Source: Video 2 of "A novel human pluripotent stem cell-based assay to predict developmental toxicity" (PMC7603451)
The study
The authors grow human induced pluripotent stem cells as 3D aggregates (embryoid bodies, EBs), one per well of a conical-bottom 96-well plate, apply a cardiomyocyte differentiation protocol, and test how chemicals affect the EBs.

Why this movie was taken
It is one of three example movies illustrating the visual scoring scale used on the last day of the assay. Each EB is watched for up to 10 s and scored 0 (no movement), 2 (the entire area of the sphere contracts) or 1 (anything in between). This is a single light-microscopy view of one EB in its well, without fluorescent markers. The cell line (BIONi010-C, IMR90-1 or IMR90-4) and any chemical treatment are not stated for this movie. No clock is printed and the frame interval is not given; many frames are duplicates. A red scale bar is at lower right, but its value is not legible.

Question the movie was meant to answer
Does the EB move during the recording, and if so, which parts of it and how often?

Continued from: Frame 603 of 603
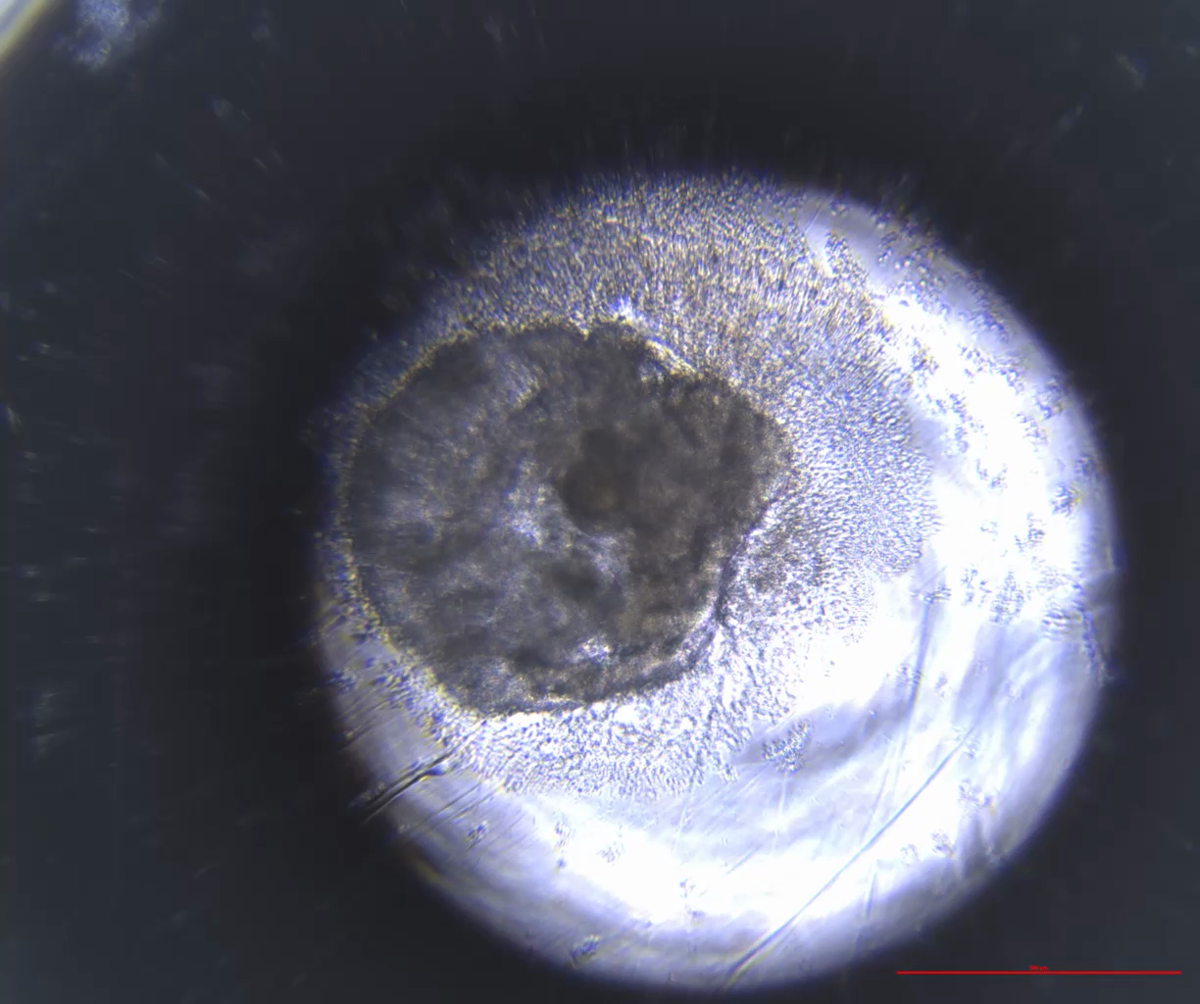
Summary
The embryoid body contains contractile tissue, probably gap-junction-coupled cardiomyocytes, which generally fire spontaneously, shorten as calcium rises and relax as it is cleared. It rests until about frame 48, then beats ten times, with shortening half complete near frames 50, 82, 107, 181, 267, 336, 359, 437, 509 and 584.

In each beat the dense core and central tissue move toward the lobe by roughly 2 to 2.5% of the body's width, the lobe shortens from core to tip and bulges sideways, the lower rim draws in, and a gap opens at the notch beside the attached layer. Core and lobe reach full extent about 8 to 10 frames after onset and are half relaxed about 20 frames after it. Six intervals are 69 to 86 frames and three only about 23 to 32. All ten contractions reach nearly the same extent, and the body returns to nearly the same resting shape (frames 1, 163, 477), without visible fatigue or lasting contracture.

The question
The embryoid body does move, repeatedly. The core and central tissue move most, then the lobe and lower rim; the far half shifts by less and the far margin by a fifth of the core's movement or less. The attached layer is tugged beside the notch and otherwise nearly still. Frames 345 and 517 show the shortened form against rest at 1, 163 and 477. Ten beats in 603 frames make about one per second only if the movie spans 10 seconds.

About 97% of the imaged body is displaced in every beat. In the study's other four movies no movement of the body comparable to a beat is found in one, and the moving area is clearly smaller in three. A later paper from the same group calls a beat full if the whole body contracts and partial if only areas do (PMC10944425). By visible movement I therefore favour score 2. Score 1 is not excluded, because the far half ends each beat stretched and its margin hardly moves, and the authors' score is not given.

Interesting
Short intervals recur: an opening run of three beats, then a pair near frames 336 and 359. The pattern is clear; its cause is not. Afterdepolarizations, re-entry or a second focus are possible. The early beats are as large as the others although they begin before relaxation is complete. Voltage and calcium imaging over minutes, with sodium-calcium exchange or ryanodine-receptor inhibitors, could help separate the causes.

After each cluster, the next beat comes about 74 to 79 frames after the last early one, within the ordinary range. Early beats may reset the pacemaker, though two examples make this tentative. Timed extra stimuli would test it.

The lower rim and far half move one to two frames before the core in the seven beats that start from rest, and the lobe's tip follows about three frames after the rim. This could mean excitation spreading toward the lobe, with muscle on both sides, or softer tissue yielding first. At full extent the lobe has shortened while the far half is stretched, as if the stronger side wins. Calcium imaging would show which cells activate first, troponin staining would map muscle, and releasing the attachments would test whether anchorage holds the far margin still.

